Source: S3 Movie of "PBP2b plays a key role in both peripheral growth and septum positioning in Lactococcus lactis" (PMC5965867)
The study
The authors study the ovoid bacterium L. lactis, using fluorescent fusions, mutants, beta-lactam antibiotics and microscopy to ask how the cell-wall synthesis enzyme PBP2b and the cytoskeletal protein FtsZ act in cell elongation and division.

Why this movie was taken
It is an additional example of untreated growth of strain NZ3900 carrying plasmid pGIBLD031, which makes FtsZ fused to the yellow fluorescent protein Venus from a nisin-inducible promoter. Cells were pre-induced with nisin, then placed on a pad of diluted M17G medium with nisin. This file is a single phase-contrast panel: cells are dark on a grey background with bright halos, and FtsZ-Venus cannot be seen here (the fluorescence is in a separate movie). The methods give one picture every 10 min for 90-120 min; the file has more frames than that, so some may be repeated or blended between time points (unsure). No clock or scale bar is printed in the frames shown.

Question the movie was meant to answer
How do the length and outline of individual cells change over time, and when and where do they divide?

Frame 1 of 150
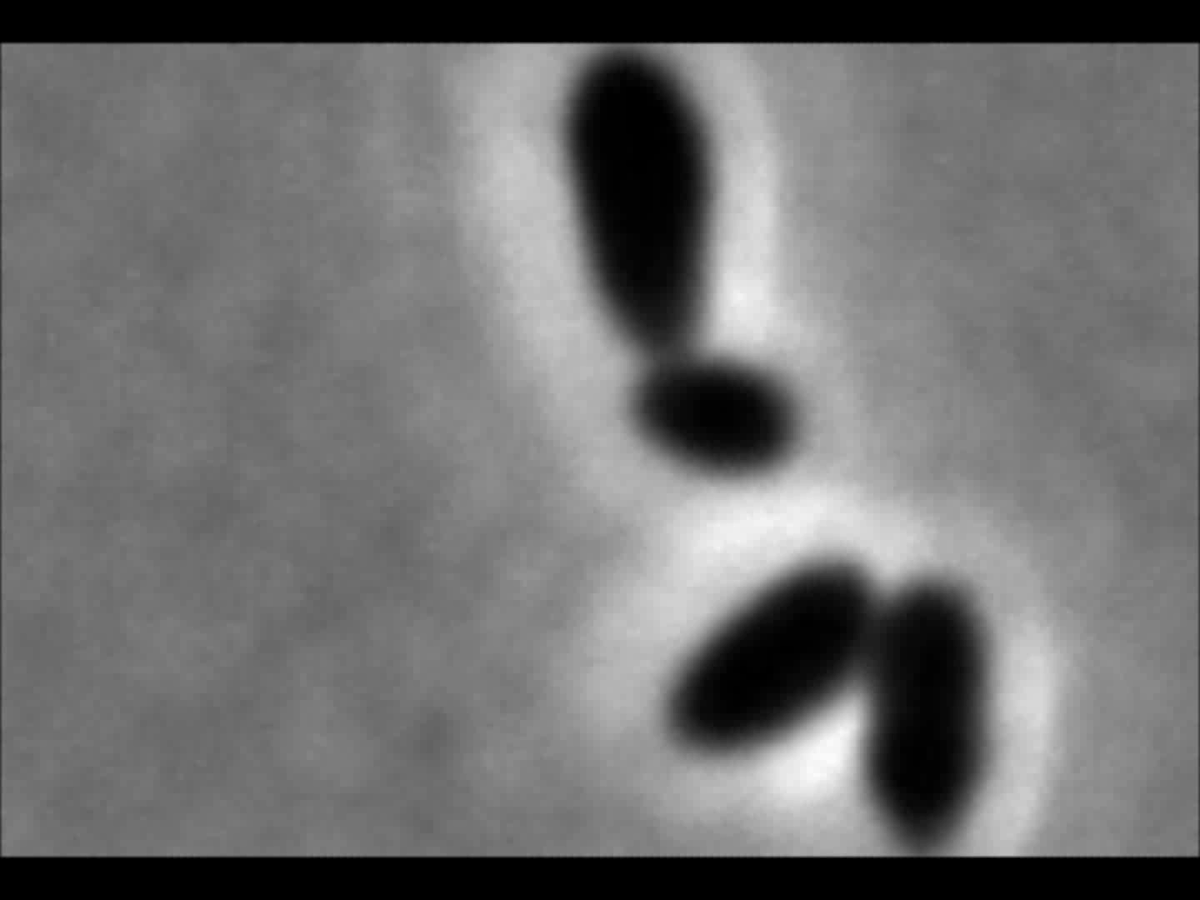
These are four cells of *Lactococcus lactis*, an ovoid bacterium whose shape is held by a peptidoglycan wall. In ovococci, FtsZ assembles a ring at midcell that organises the wall-building machinery. Septal synthesis closes the cell in two and makes new poles, while peripheral synthesis, which involves PBP2b, inserts wall near midcell and lengthens the cell. The balance between the two sets how long a cell gets before it divides. These cells also make FtsZ-Venus from a nisin-induced plasmid, so they may carry extra FtsZ, but the fusion is invisible here; phase contrast shows only outlines. The movie asks whether each cell elongates, and when and where it constricts.

At the start the cells are at different stages. One short, nearly ovoid cell touches the tapered end of a much longer, club-shaped cell; they may be unequal sisters, or simply neighbours in contact. The other two are rod-like, roughly twice as long as wide, and meet at one end in a V, as expected of sisters still joined at a pole, though their division was not seen. One of this pair has a faint waist, possibly an early septum. The long cell has no clear constriction, so its length probably reflects elongation running ahead of septation.

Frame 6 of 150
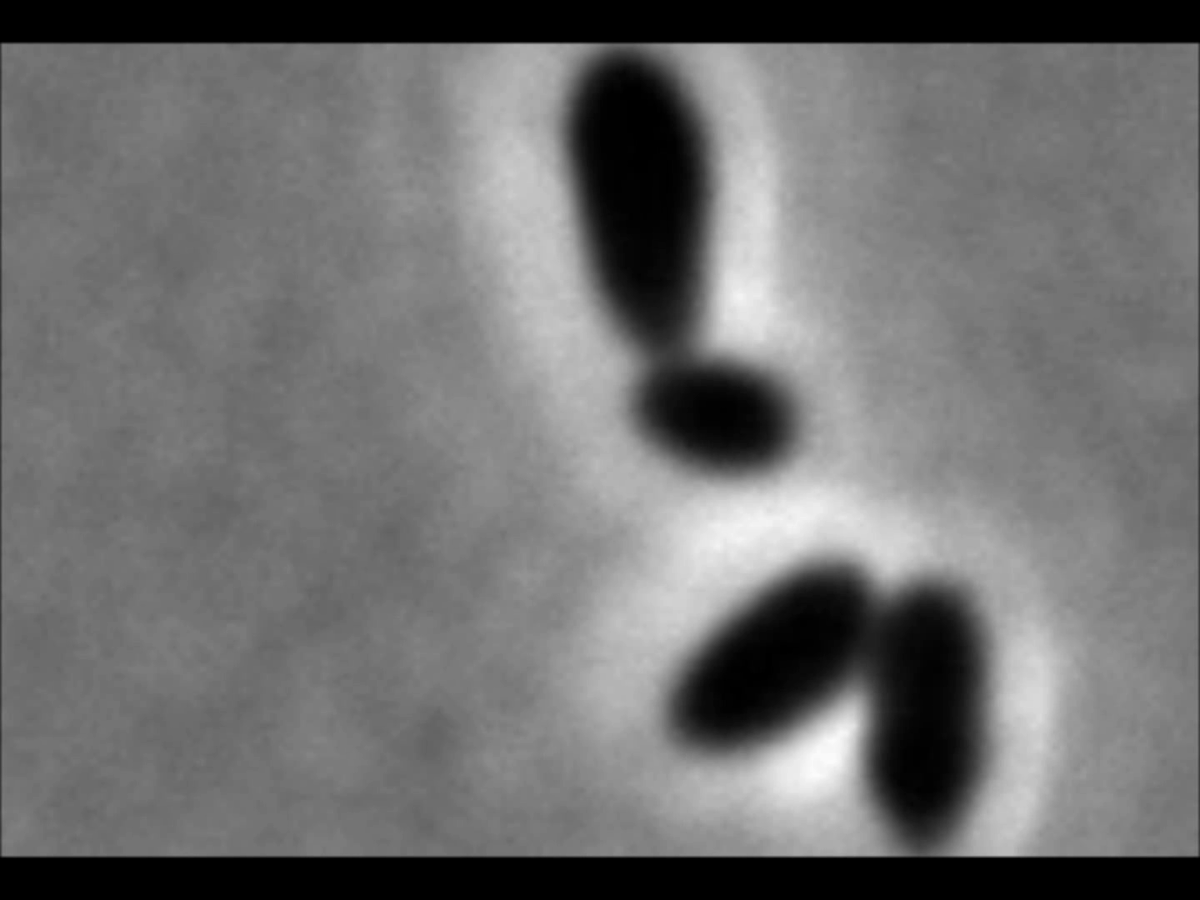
None of the four cells has measurably elongated, constricted or separated: the club-shaped cell keeps its length and taper, the short ovoid cell still touches its narrow end, and the V-shaped pair keeps its angle and contact. This does not show that wall synthesis has paused. With pictures taken every 10 min over 90-120 min but spread across 150 frames, these frames probably repeat a single time point, so the cells may have had no real time to grow.

The interval therefore serves as a baseline for each cell's outline. The faint waist in one cell of the pair has not deepened, so whether it marks an active septum remains open; progressive narrowing there in later frames would support that reading.

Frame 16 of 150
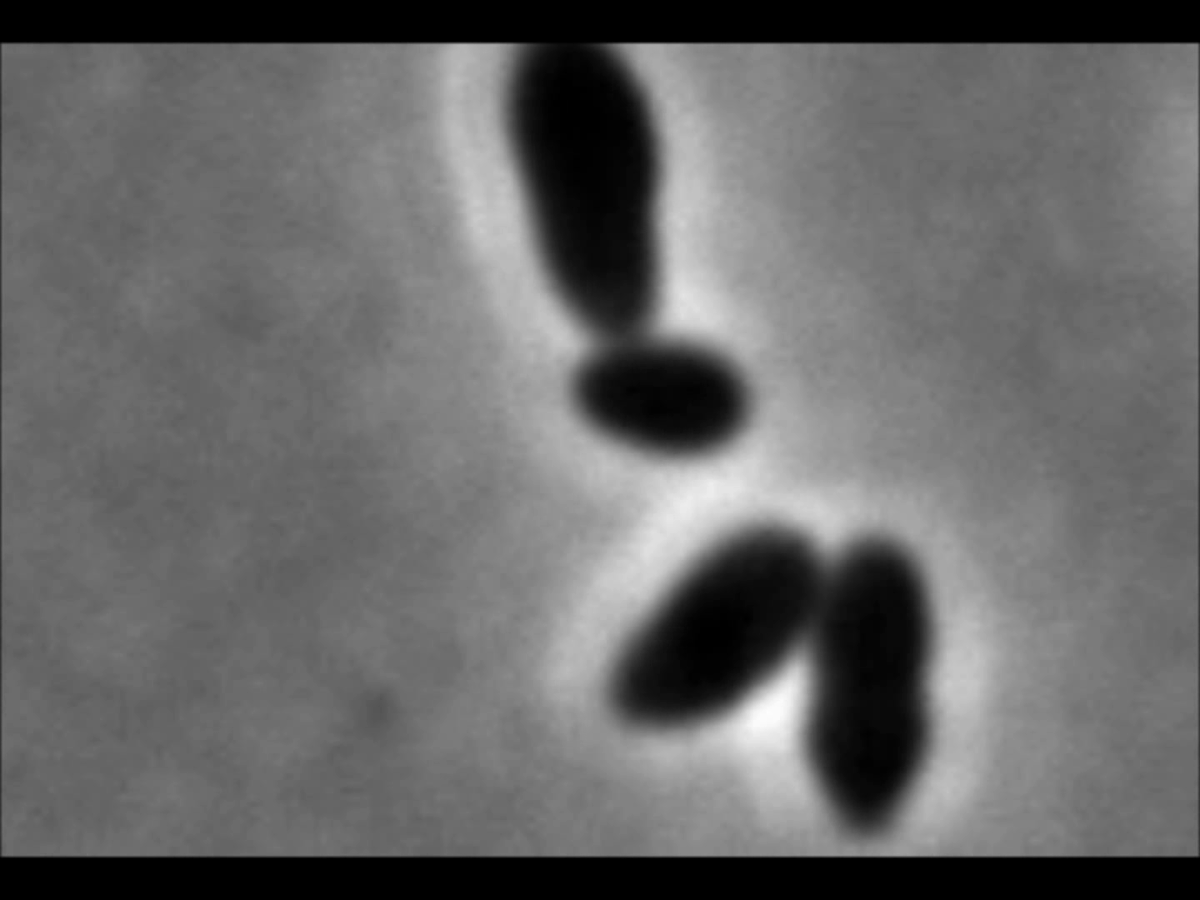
The cells have now had real growing time, probably one 10-min step, as the change comes all at once after a run of identical frames. The whole group and the background shift together, so that displacement is stage drift, not cell movement.

The clearest change is in the right-hand cell of the V-shaped pair: its waist is now a notch on both flanks, close to midcell. This supports the earlier guess of a division site, where septal synthesis is probably starting to draw the wall inward. This cell and its partner look about 5% longer and the short ovoid cell about 10% longer, consistent with elongation alongside early constriction. The outlines are also sharper than before, so part of both changes could come from focus, and the short cell's gain is the least certain.

The club-shaped cell now shows a shallow dent on one flank, perhaps an incipient division site, but its far pole leaves the field, so its length cannot be judged. No cell has divided, and both contacts persist.

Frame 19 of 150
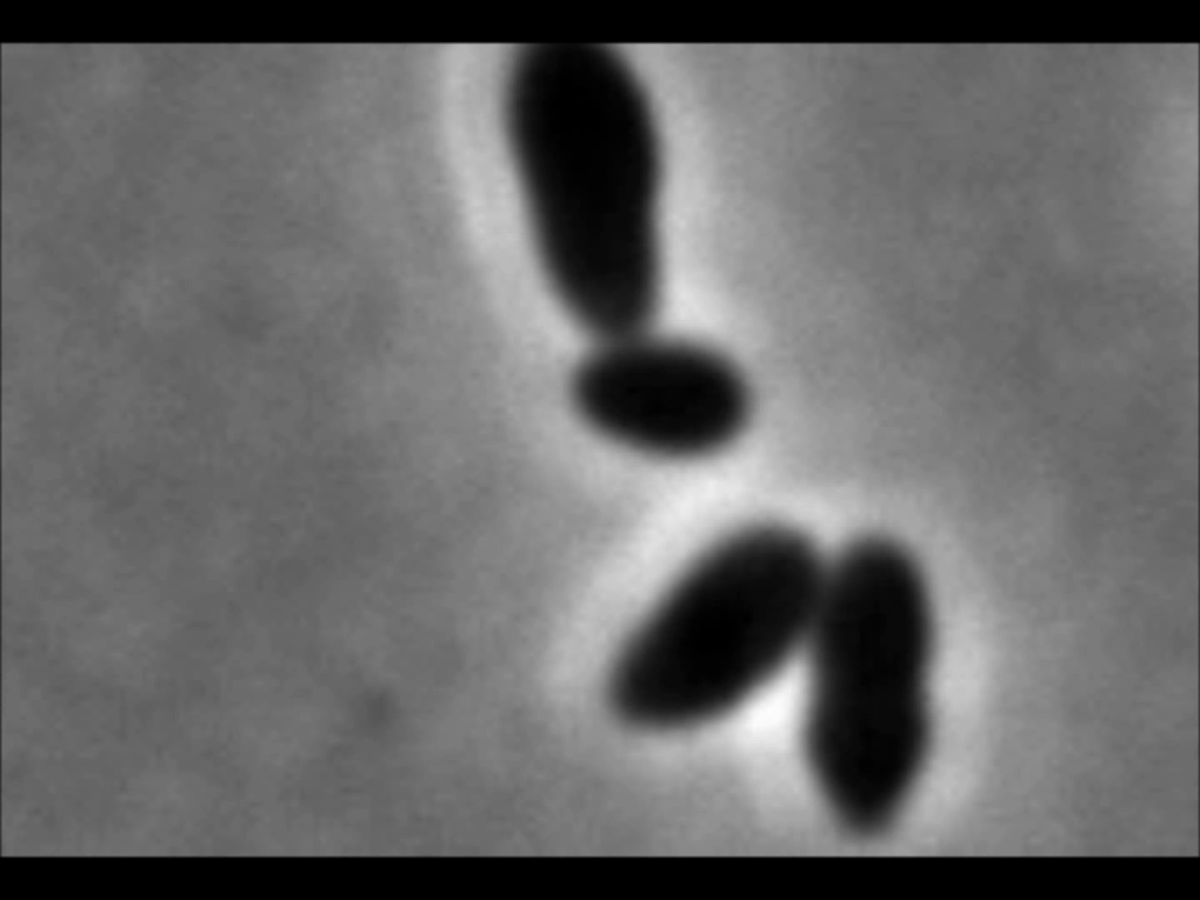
The cells have not visibly changed: no outline has lengthened, no waist has deepened and no contact has opened. The right-hand cell of the V-shaped pair keeps the same shallow notch on both flanks, and the club-shaped cell keeps its one-sided dent. Even the background texture is the same, so these frames almost certainly repeat one time point, and the stillness says nothing about whether wall synthesis or constriction is continuing.

It also means the notch still rests on a single real growth step and has not been confirmed as progressive. The next new time point is the useful test: an active septum should narrow further at the same place, whereas a notch sharpened only by focus should not.

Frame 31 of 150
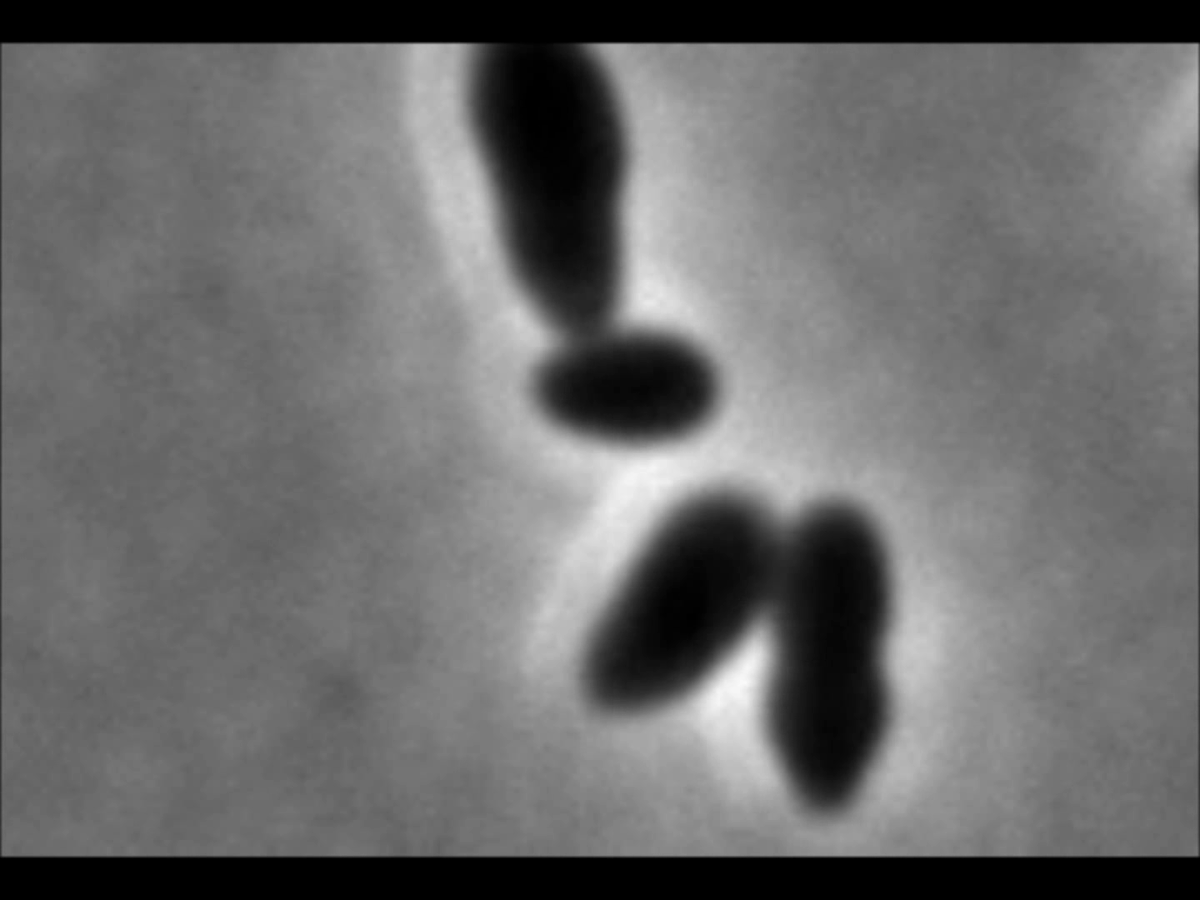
The constriction in the right-hand cell of the V-shaped pair advances while the cell elongates slightly. Its notch has deepened modestly at the same site, most clearly on the outer flank, to about 85% of the cell width, and the focus is no sharper than before. This second real growth step therefore passes the test set earlier and favours a true division site, probably with septal synthesis building inward there. The cell has also lengthened by about 3%, so peripheral synthesis has probably not stopped as constriction proceeds, as is known for ovococci.

The short ovoid cell has hardly lengthened, by 1-2% at most, and still shows no waist; its partner-cell neighbour shows no measurable gain either. Net growth in this step is small, though changes of this size are near the limit of what the outlines can show. The club-shaped cell's dent persists and a slight angle now faces it on the opposite flank, making a division site more plausible.

The V has closed by several degrees and the short cell has swivelled, perhaps pushed as neighbours grow against their contacts and the pad. No cell has separated.

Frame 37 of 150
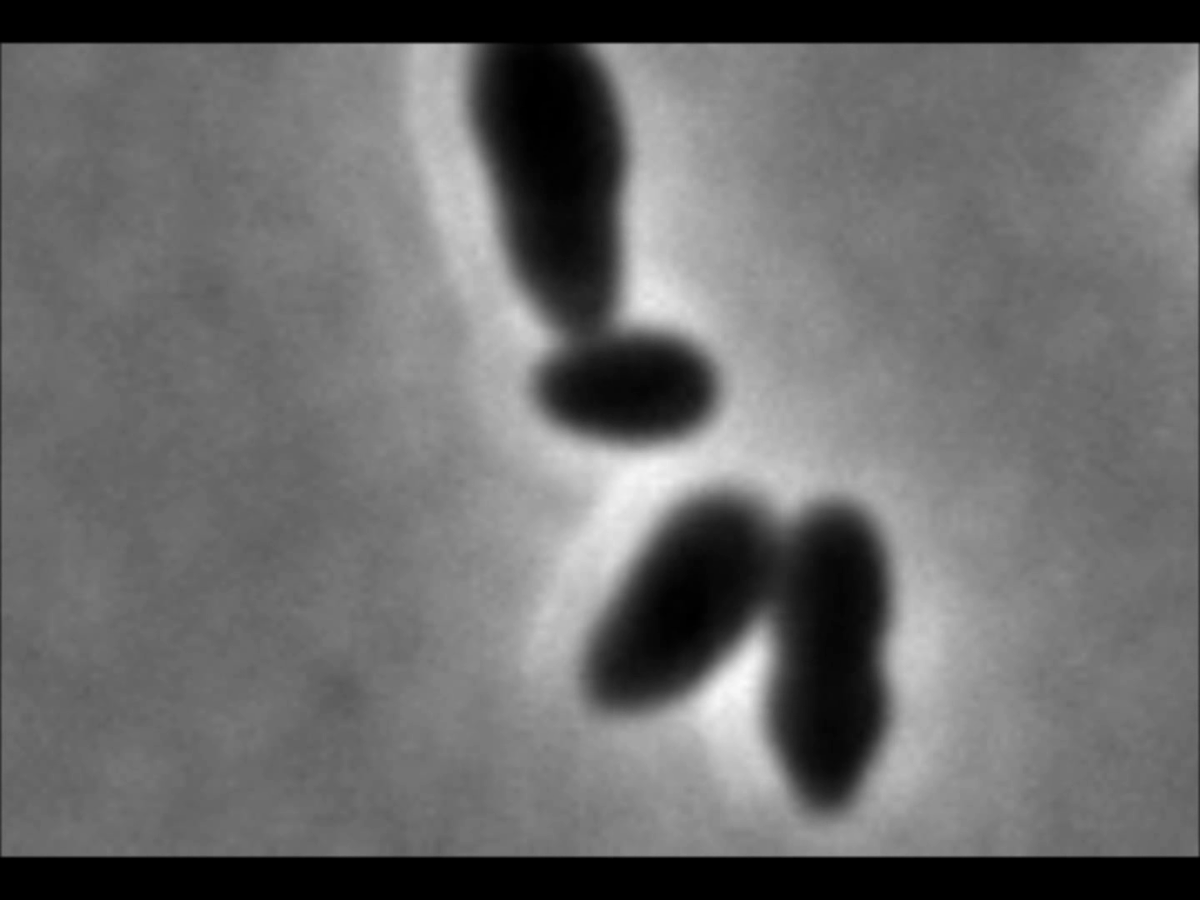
The cells have not visibly changed: every outline, the notch in the right-hand cell of the V-shaped pair, the club-shaped cell's dent and both contacts are the same as before. The background texture matches too, so this is almost certainly one time point held on screen, and it says nothing about whether wall synthesis or constriction continues.

The pattern of holds does suggest a timescale. If each picture lasts about 15 frames, the movie holds about ten time points, which fits 10-min sampling over 90 min. The roughly 3% lengthening in the last step would then mean a length doubling time of over three hours, though one small step is too close to measurement error to be more than a rough estimate. That is slow for *L. lactis*, which in rich medium can double in under an hour. Adaptation to the diluted medium on the pad or the burden of making FtsZ-Venus might contribute, but this movie cannot separate them.

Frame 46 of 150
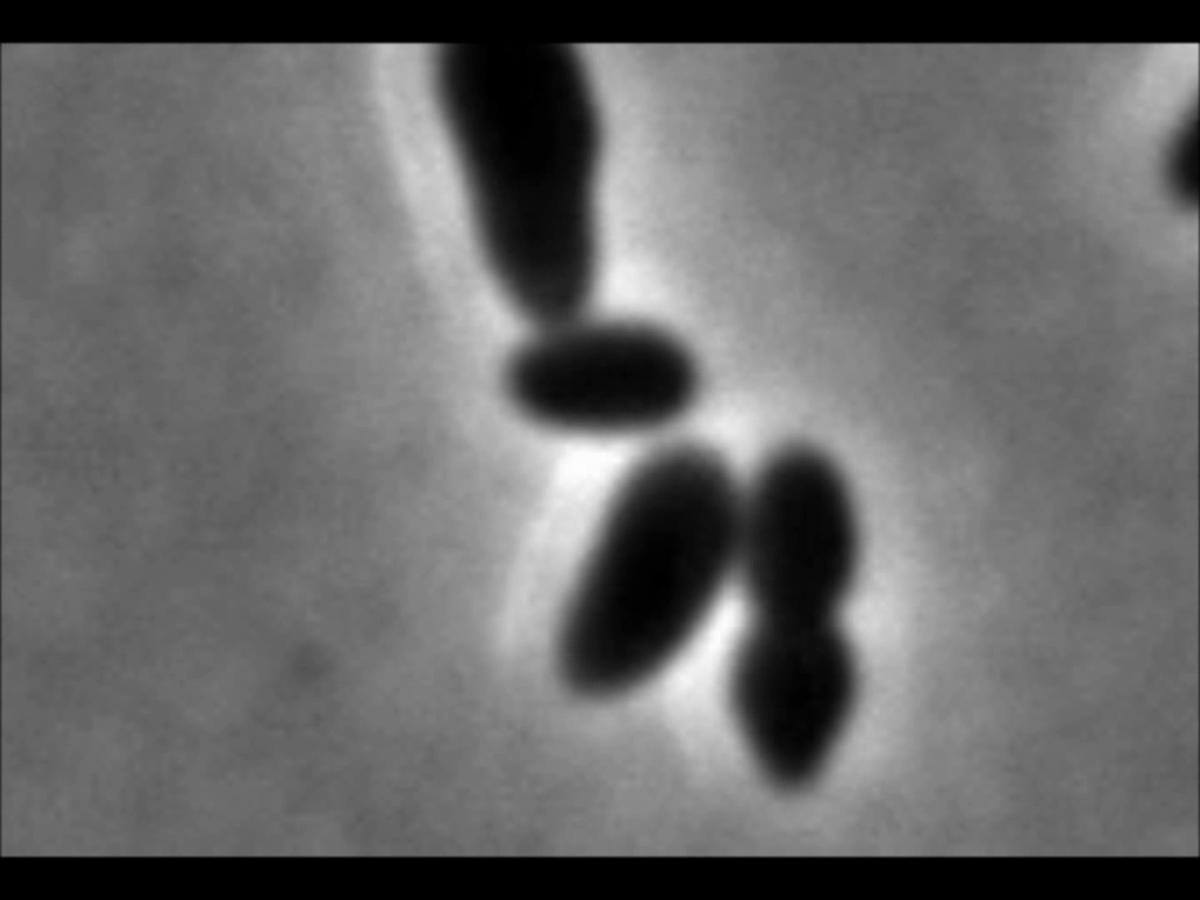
The right-hand cell of the V-shaped pair is now clearly dividing. Its notch has become a deep waist on both flanks, narrowing from about 85% of the cell width to under two-thirds of it, at the same midcell site. Focus alone would not produce that, so septal synthesis is almost certainly drawing the wall inward and shaping two new poles. The deepening exceeds either earlier step, so constriction may be speeding up. The daughters are nearly equal but still joined.

This cell also lengthened by about 12% and its partner and the short ovoid cell by about 5% each, so net elongation continues during constriction. A 12% step would imply doubling in about an hour, far faster than the previous step suggested; single steps clearly vary too much to give a rate.

The dividing cell's outer tip stays nearly fixed against the pad while its other end advances toward the short cell, so the gap closes. The V narrows by about ten degrees, and its contact now looks more side-to-side, weakening the evidence for a shared pole. The club-shaped cell's dent has not clearly advanced.

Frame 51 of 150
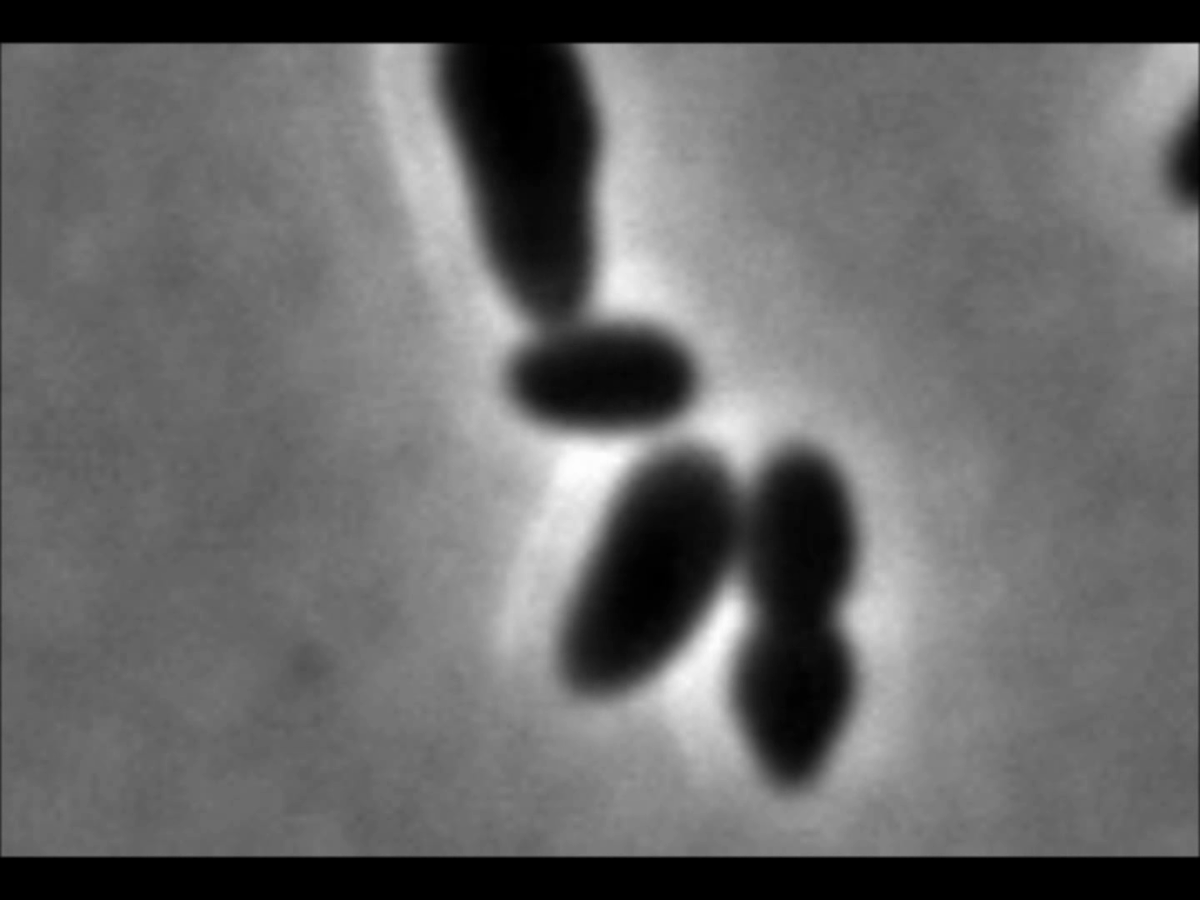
The cells have not visibly changed: the dividing cell keeps the same deep waist, its daughters remain joined, and no other outline or contact differs. This is almost certainly the same time point held on screen, so it does not show that septal synthesis has stalled, and the possible speeding-up of constriction still rests on one step.

The held picture does allow the cells to be compared as stages of one cycle. Each half of the dividing cell is about as long as the short ovoid cell, which fits that cell being fairly recently born. The dividing cell's partner is about one and a half times that length and has no waist, so it is probably still elongating before visible constriction. In ovococci FtsZ usually assembles at midcell well before the outline narrows, so a smooth flank here does not rule out a ring already in place.

